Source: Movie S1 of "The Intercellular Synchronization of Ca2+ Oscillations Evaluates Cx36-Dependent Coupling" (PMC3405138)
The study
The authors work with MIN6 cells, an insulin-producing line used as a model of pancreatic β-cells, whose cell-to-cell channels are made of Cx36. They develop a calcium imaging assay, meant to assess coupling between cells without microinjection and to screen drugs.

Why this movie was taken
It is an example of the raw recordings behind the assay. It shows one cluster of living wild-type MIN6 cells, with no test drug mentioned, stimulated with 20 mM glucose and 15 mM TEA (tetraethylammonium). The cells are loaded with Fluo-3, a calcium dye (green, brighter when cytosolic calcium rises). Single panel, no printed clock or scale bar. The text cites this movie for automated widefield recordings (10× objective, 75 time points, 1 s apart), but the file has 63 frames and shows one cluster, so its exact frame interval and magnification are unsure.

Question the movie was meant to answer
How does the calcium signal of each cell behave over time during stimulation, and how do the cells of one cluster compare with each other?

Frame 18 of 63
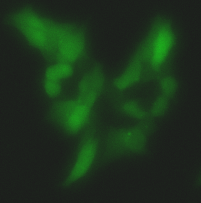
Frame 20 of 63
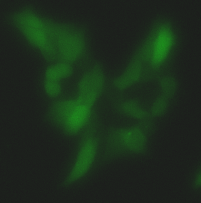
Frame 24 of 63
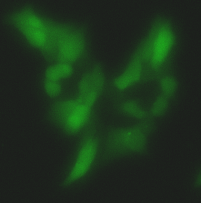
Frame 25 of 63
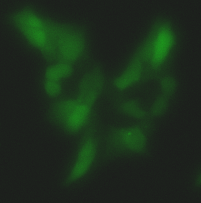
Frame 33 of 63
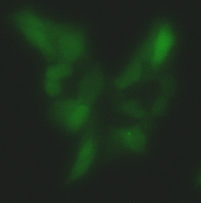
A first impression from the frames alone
The outer left branch drops from one-to-one following to two responses per three subgroup firings. The notes time outer left branch rises at frames 5, 9, 14 and 18 (intervals 4, 5, 4), then at 24, 28, 35, 38, 45, 49, 55 and 59 (intervals 6, 4, 7, 3, 7, 4, 6, 4). From frame 18 long and short waits alternate, because the branch misses the subgroup's firings at 20, 30, 41, 52 and, by the last frame, 63. Partial conduction block of this type is known in coupled excitable tissues such as heart. Here it would mean that current reaching the branch is marginal, or that the branch recovers more slowly than its drivers. Synchrony would then depend on firing rate as well as on coupling, so a pairwise correlation score could fall without any loss of channels. Independent rhythms that happen to lock at this ratio are not excluded.

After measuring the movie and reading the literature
One cell branch skips its neighbours' early firings
In one small cluster of insulin-producing cells, an arm of cells first fired together with its neighbours and later skipped 5 of their 17 calcium pulses, mostly those that came soon after the last one, but the movie cannot show why.

What cannot be settled comes first: there is one cluster, one movie, about one image per firing phase and no perturbation, so cause and direction are untested.

What is seen is clear. The left outer arm of the cluster touches a central cell, which lies above a bright cell; a lower elongated cell and a right-hand ring complete the group. Unsupervised grouping returns the arm as one unit. All six arm regions rise at the 12 frames the first reader listed and at none of the five other central firings; the central and bright cells and the upper right-edge cell rise at all 17. The elongated and lower right-edge cells fall below criterion at frame 20, so that first skip is also weak in the subgroup. Residual bumps at 30 and 41 match light in an empty gap. The last miss is cut off by the end of the movie.

The arm is not independent: 12 of 12 events coincide with a central one, which shuffled intervals never reproduced. Exact one-in-three skipping has a chance of 0.0008 to 0.004, judged after seeing it.

The best description is that the subgroup speeds up at frame 18 and the arm leaves out early firings. One recovery time predicts 16 of 17 outcomes under two ways of timing, better than central firing strength (13 of 17), and only 1.1% of comparable random skip patterns fit as well. Several measurements speak against a simple conduction-block story. The arm measurably lags in only 2 of 12 shared events and its tip leads once. Firing 49 is weak on the right instead. The recovery rule alone rarely gives a regular 2-of-3 pattern. Two mutually coupled pacemakers remain almost as likely.

The source paper calls the movie synchronous in most cells and does not describe skipping; its full text and the figures showing calcium recordings or their analysis were examined. Under its 70% rule the arm is borderline, 71% overall and 64% from frame 18. My approximate synchrony index fell from 0.87 (4 peaks) to 0.71 (12 peaks) in this untreated cluster, but the subgroup alone scored only 0.80 over the movie, so the arm does not explain all of the loss. Whether coupling itself stayed constant was not measured.

Waves that miss some beta cells are already known (PMC5743929, PMC6624746). What is left as new is the event-by-event 2-of-3 pattern in one MIN6 cluster. Two relevant papers were unavailable. I rate it a real, modestly interesting new case of a known kind.

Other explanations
(1) Two coupled pacemakers, locked near 2:3: about 0.4. For: branch tip leads at 23/24; 10 of 12 shared events show no order; firing 49 is strong in branch and centre but weak in elongated and right-edge cells (0.51, 0.51, 0.34), so failures are not one-way. Against: centre first in 2 of 12; the early skipped beats suit recovery. No test here separates it from following. (2) Weak driving current alone: about 0.1. For: firing 20 is weak (0.36). Against: skipped firings 30, 41, 52 and 62-63 have central sizes 0.95, 0.94, 1.00, 1.31, while answered firing 55 had 0.39; amplitude predicts only 13 of 17. It could still add to slow recovery. (3) Unrelated rhythms aligned by chance: under 0.03; 12 of 12 coincide. A shared outside drive without junctional coupling is not excluded. (4) Artefact: under 0.02. Skips occur in one region while others rise in the same frame; bleed-through would hide misses, not create them. Missing frames (75 described, 63 in file) could distort intervals but not create the skips. (5) Electrical spikes in the branch without visible calcium: untested.

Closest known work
Nearest opened: PMC5743929 (passages), mouse islet slices and model: calcium waves differ in size and do not always include all beta cells, with heterogeneous coupling. Same: some cells miss some waves. Left as new: one cell group followed event by event, with a 2-of-3 pattern and a recovery-time description, in one MIN6 cluster. PMC6624746 (opened, passages): waves do not always cover the islet; a brief refractory period after initial bursts; no skipping ratio in passages seen. PMC3554663 (opened, passages): wave spread and speed. PMC10557430 (opened, passages): synchrony model; no n:m locking in passages seen. PMC4882376 (abstract opening only): conditional spike transmission in electrically coupled neurons. PMC5783887 and PMC6393571 (search openings only): 2:1 and Wenckebach conduction in human heart. PMC1301315 and PMC3907241 (excitation waves in islets; MIN6 cluster synchrony) were not available, so a prior report may exist.

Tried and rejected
Hidden full responses in misses: rejected. Duplicate frames, saturation, global light change: not the cause. Chance alignment: rejected. Central firing strength as sole cause: poor fit, 13 of 17. Fixed recovery as sole source of a regular ratio: rejected. Consistent branch delay as proof of following: rejected, 2 of 12. Jittering times by 0.2 frame leaves the fit at 16-17 of 17, but does not separate rivals. Deconvolved event times in missed windows were unreliable and not used.

